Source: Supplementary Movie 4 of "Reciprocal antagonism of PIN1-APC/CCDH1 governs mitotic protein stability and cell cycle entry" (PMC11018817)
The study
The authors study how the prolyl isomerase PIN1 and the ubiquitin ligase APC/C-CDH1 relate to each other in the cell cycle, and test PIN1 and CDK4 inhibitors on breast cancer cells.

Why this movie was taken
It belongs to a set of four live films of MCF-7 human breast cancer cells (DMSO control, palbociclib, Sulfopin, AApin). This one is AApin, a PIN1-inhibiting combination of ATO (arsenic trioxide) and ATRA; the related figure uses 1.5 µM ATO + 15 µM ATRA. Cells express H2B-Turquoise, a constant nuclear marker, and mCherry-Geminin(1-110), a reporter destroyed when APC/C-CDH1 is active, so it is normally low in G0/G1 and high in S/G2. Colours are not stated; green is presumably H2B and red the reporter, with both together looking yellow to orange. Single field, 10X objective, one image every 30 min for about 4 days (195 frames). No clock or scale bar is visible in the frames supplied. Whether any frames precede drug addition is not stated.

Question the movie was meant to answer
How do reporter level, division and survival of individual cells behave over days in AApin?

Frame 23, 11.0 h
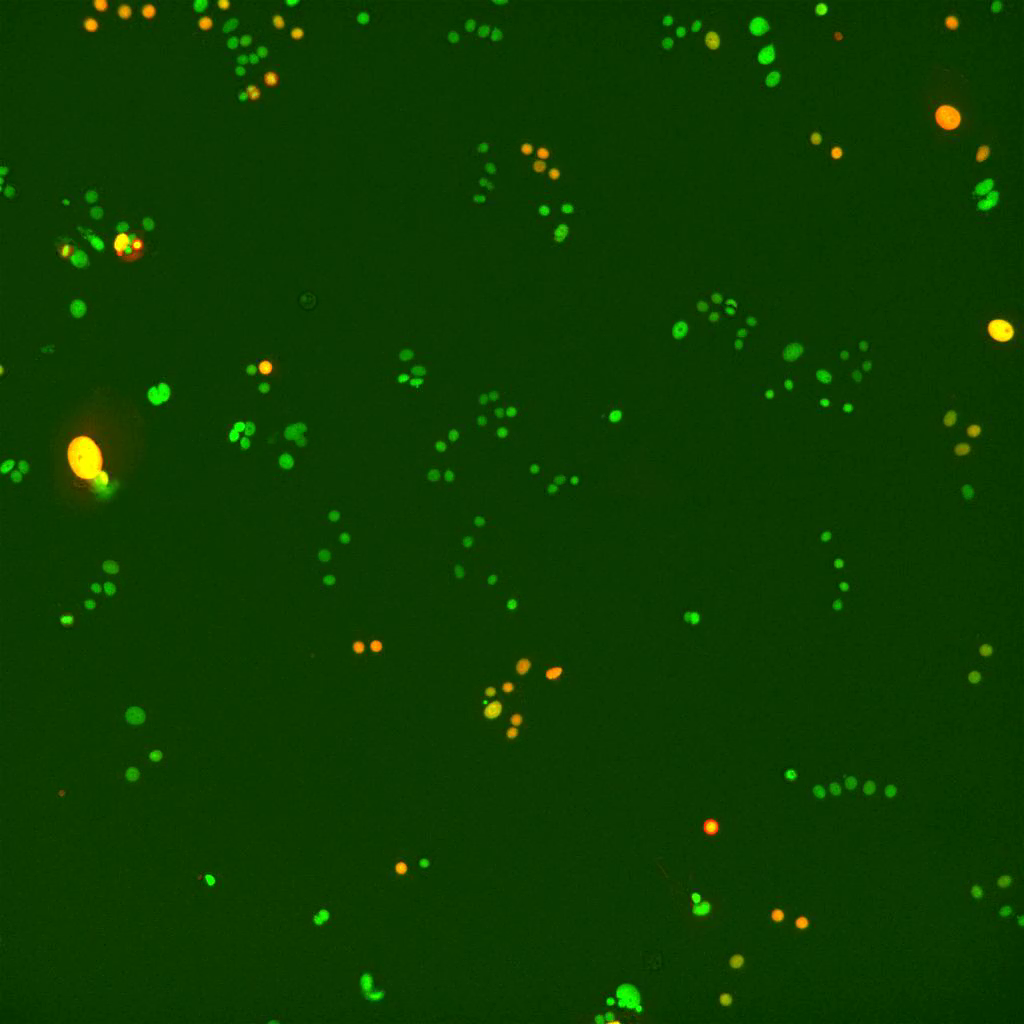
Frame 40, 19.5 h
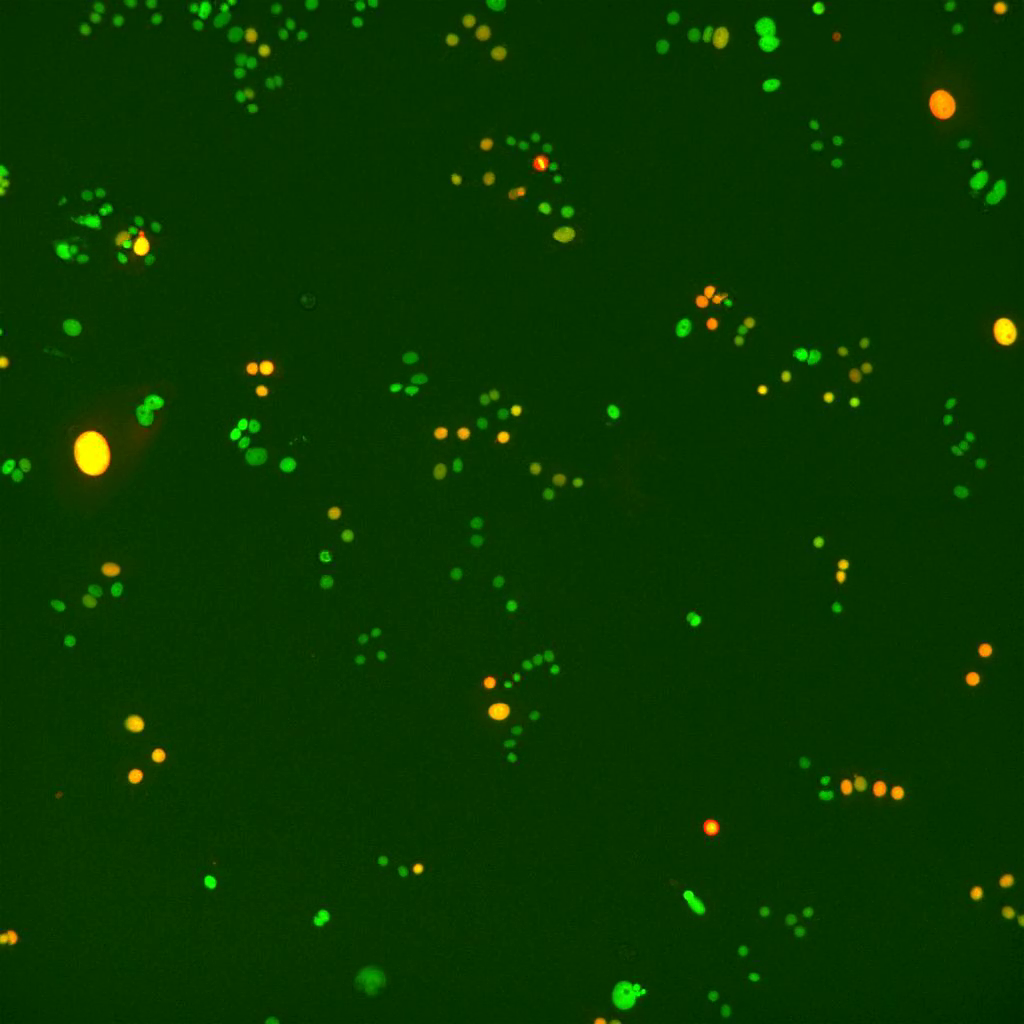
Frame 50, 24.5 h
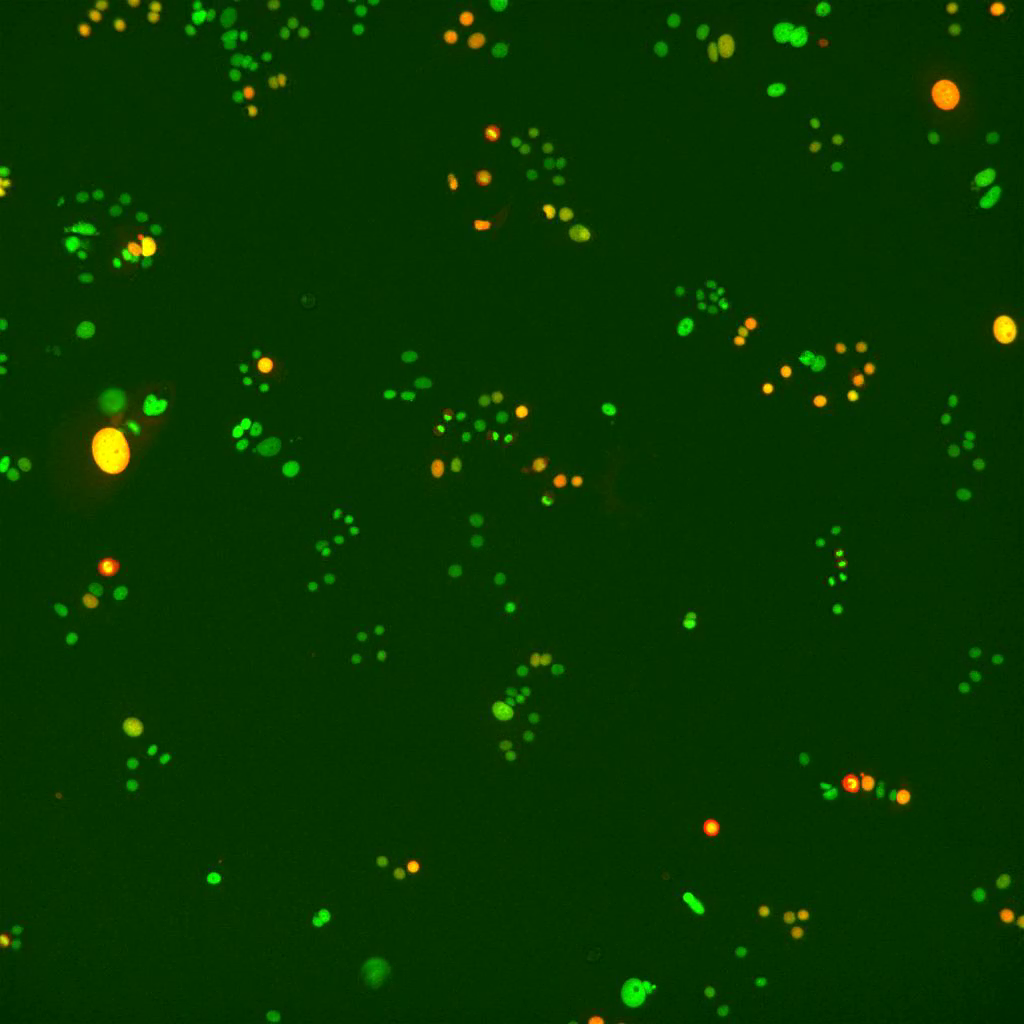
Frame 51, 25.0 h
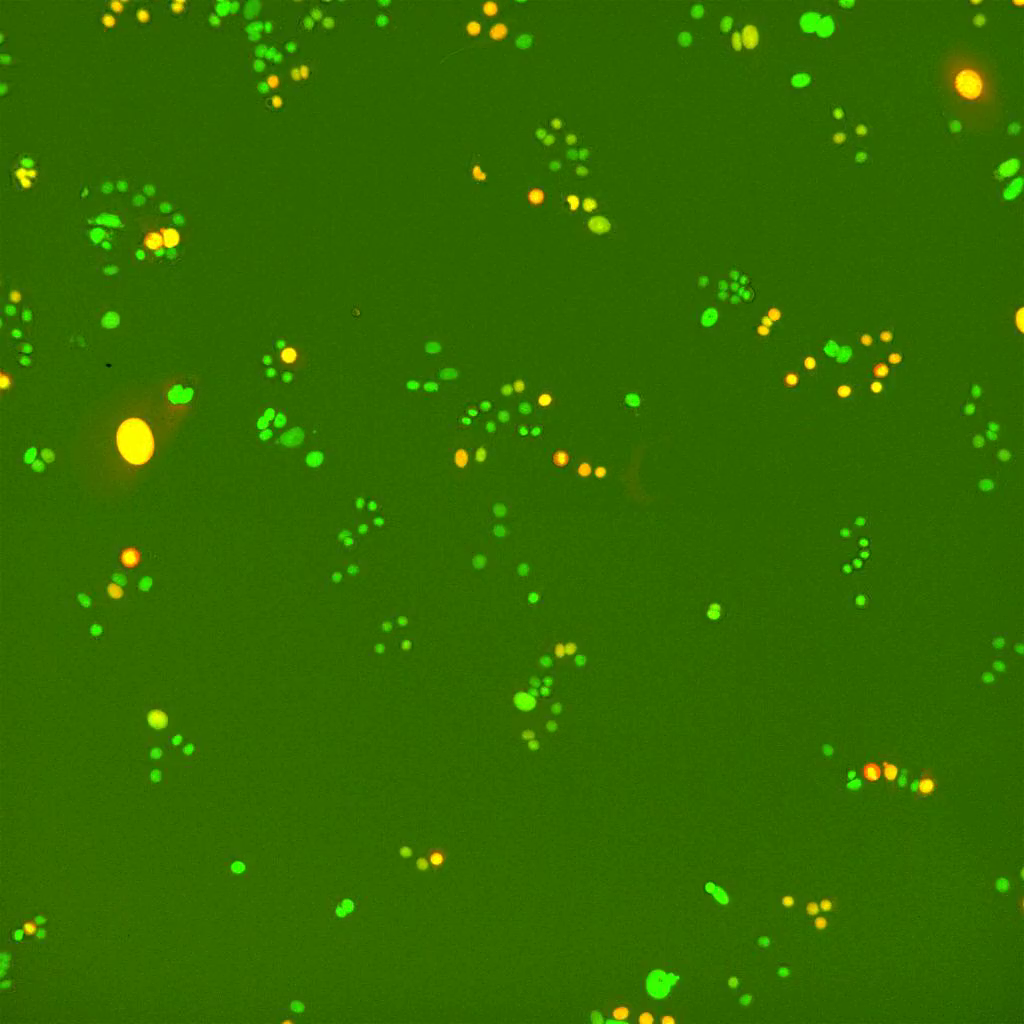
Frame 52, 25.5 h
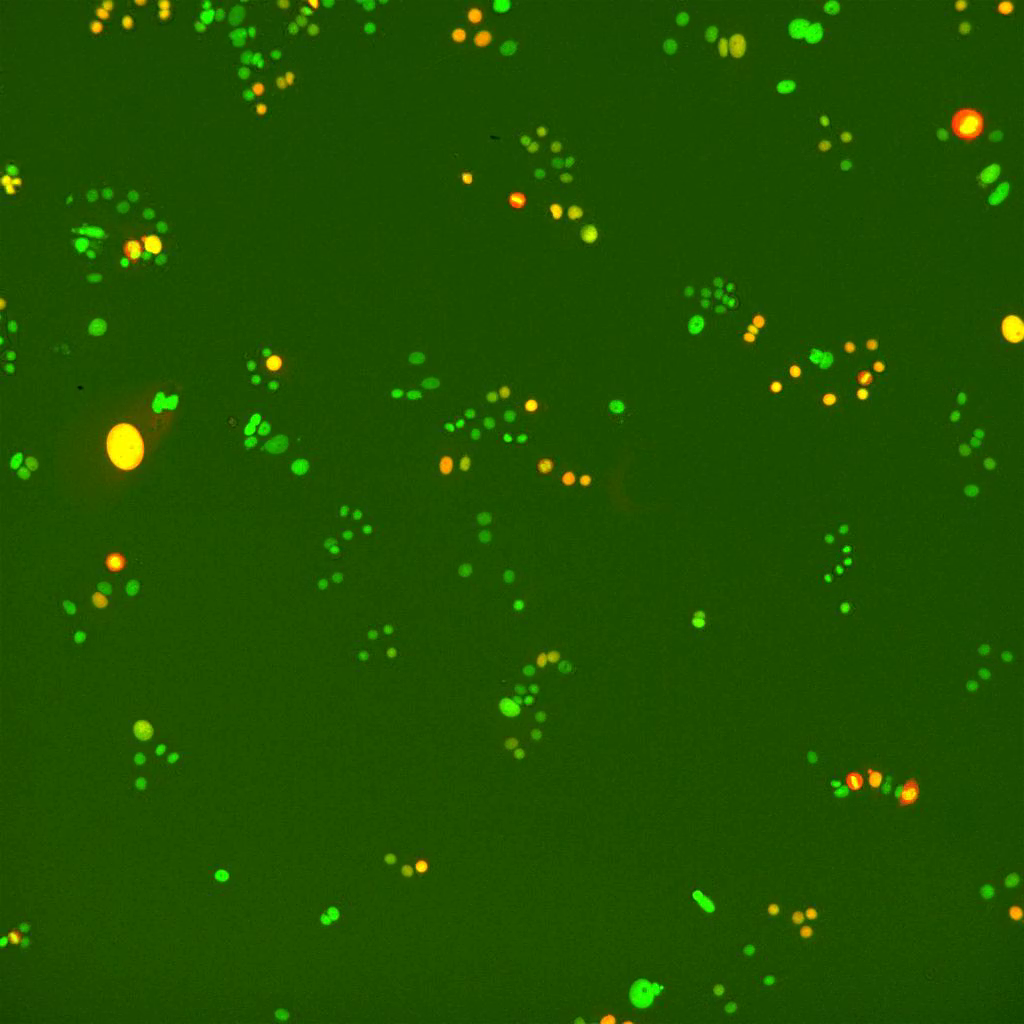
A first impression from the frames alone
S/G2 seems to lengthen before mitosis fails: the same colony takes longer from Geminin rise to mitosis after the step than before it. Before the step, the lower-central nuclei gain Geminin at about 8-11 h and most divide by about 19.5 h. After it, nuclei of this colony gain Geminin at about 27-33 h; a few enter mitosis from about 41 h, many only at 46-55 h. The four small left-centre nuclei are born near 22-24 h, are clearly Geminin-positive by about 38 h, and enter mitosis only around 55-58 h. That is roughly 9-12 h against about 13-25 h. The notes emphasise mitotic delay, but this suggests an earlier slowing in S or G2. Replication stress or a G2 checkpoint from arsenic could explain it. APC/C-CDH1 activation alone would not, because the reporter stays high. The times are my rough readings, and crowding or the reporter threshold could bias them.

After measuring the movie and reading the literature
PIN1-blocking drug mix lengthens time before mitosis
In one filmed field of breast cancer cells, a PIN1-blocking drug mix roughly doubled the time from the rise of an S/G2 marker to the start of mitosis, so most of the delay comes before mitosis; the paper already plots the overall lengthening.

Whether S or G2 is lengthened could not be tested: the films carry no replication or DNA-damage marker, total H2B failed as a substitute, and there is one AApin field, with no arsenic or retinoid alone. What can be tested is the reader's timing claim, and it holds.

The step at 25 h appears in all four films and matches drug addition after 24 h of pre-imaging in Fig. 5c. In the lower-central colony, 4 of 4 tracked cells that turned on the reporter before the step reached envelope breakdown in 9-11.5 h; at the step, 6 of 7 could be timed and all 6 took 13.5-22 h. The left-centre quartet agrees by eye. Over the field the median rises from 9.5 h (35 breakdowns scored among 48 onsets) to 22 h (21 of 33), while DMSO goes from 9.5 to 10.0 h (24 of 33) although it becomes more crowded. Mitosis lengthens too, by about 3 h, so most of the delay in this field lies before mitosis. The effect is less marked in later cells (18 h, 32 of 53), and a third of the key group was never seen to exit.

An early site of action is only suggested. Cells under 4 h past onset at addition were slowed (n=21); those 4-8 h past had a normal median (n=12). But the 8-11 h group was slightly slow (12.0 h, n=6), two late cells were strongly delayed, only completed mitoses count, and a drug lag would look alike. Reporter rise is roughly halved, but palbociclib does this too, so it is not an arsenic signature. Replication stress is untested, and partial APC/C-CDH1 activity is not excluded by a reporter that stays high.

Sulfopin and the last palbociclib cells also lengthen from onset to exit, though missed breakdown calls make the pre-mitotic share in Sulfopin unreliable.

The paper already plots longer S/G2/M in these tracked cells (Supplementary Fig. 6j) and calls it extended G2/M. Its flow cytometry at a lower dose shows no rise in S/G2/M cells, which sits awkwardly with this film. Arsenite is known to delay entry to and exit from mitosis. I did not find the pre-mitotic versus mitotic split in what I read. The observation is real and, in its main part, already published; the refinement is modest.

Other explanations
(1) Only mitosis is prolonged: rejected as sole cause; NEBD itself is about 12 h later (21 of 33 timed), mitosis only about 3 h longer.

(2) Medium change, illumination, crowding or display: all four films share the frame-51 jump, and DMSO grows denser without lengthening (24 of 33 timed, 10.0 h). About 4%; unreplicated field-specific effects remain possible.

(3) Reporter threshold: a slower rise would make onset look later and shorten the interval; thresholds 30 and 60 agree. Rejected.

(4) Late G2 checkpoint: for, cells sit near plateau red for hours; for, 2 late-stage cells were strongly delayed and the 8-11 h group took 12.0 h; against, 12 cells at 4-8 h past onset had a normal median. About 35%.

(5) Incomplete APC/C-CDH1 shut-off: for, slower reporter rise in AApin, and in palbociclib, where the paper reports APC/C-CDH1 reactivation; against, plateau is unchanged. The reader excludes only full activation. About 35%, untested.

(6) Slowed protein synthesis under arsenic: would slow reporter and H2B rise (1.35 to 1.25 at +8 h); untested, about 20%.

(7) Loss of PIN1 protein as the trigger: against, the paper's blot (Supplementary Fig. 6g, lower dose) still shows PIN1 at 24-48 h, whereas slowing here starts within hours; inhibited but undegraded PIN1 is not excluded.

(8) Selection of slow cells: incomplete cells are handled by Kaplan-Meier for the main claim, but not for the elapsed-time test.
Rivals 4-7 can act together, so these do not sum to 100%.

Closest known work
Nearest: PMC11018817, the source (opened). Same films; the same S/G2/M lengthening is plotted in Supplementary Fig. 6j. Left as new: the pre-mitotic versus mitotic split and the slowed reporter rise, as measurements in one field.

PMC1570045 (passages read): arsenite delays entry into mitosis after G2 release (mitotic-index peak 3 to 6 h) with or without p53, and delays exit in p53-negative cells; cites earlier G2-delay reports. Same: arsenic delays entry and exit. Differs: 5 µM arsenite alone, G2-synchronised TR9-7 cells, bulk index. It favours a G2 delay, against my early/S inference.

PMC4926759 (passages read): arsenite alters S-phase entry in Fucci astrocytes by live imaging. Differs: astrocytes, unscheduled S entry, not a slower S/G2.

PMC6420791 and PMC7177455: search openings only, not opened (chronic arsenite and mitosis; ATO with valproic acid, G2/M arrest).

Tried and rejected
Total H2B as an end-of-S marker: no plateau even in DMSO; reaches 1.29x (DMSO) and 1.59x (AApin, onset 51-60) at NEBD, so unusable. Elapsed-time test: suggestive only, since groups are 5-11 cells, completed mitoses only, and the oldest group does not fit. Sulfopin NEBD median for frames 60-75: discarded because missed NEBDs inflate it. AApin-specific slow reporter rise: rejected, palbociclib shows it too. My earlier statement that all ten checked tracks were clear is narrowed to about 8 of 10. Splicing: no duplicate frames; the shift at frame 51 was registered before tracking. Red clipping: interphase plateau about 185-200 of 255. First tracking run timed out. First crops of the left-centre group showed other nuclei; a check is the right one.

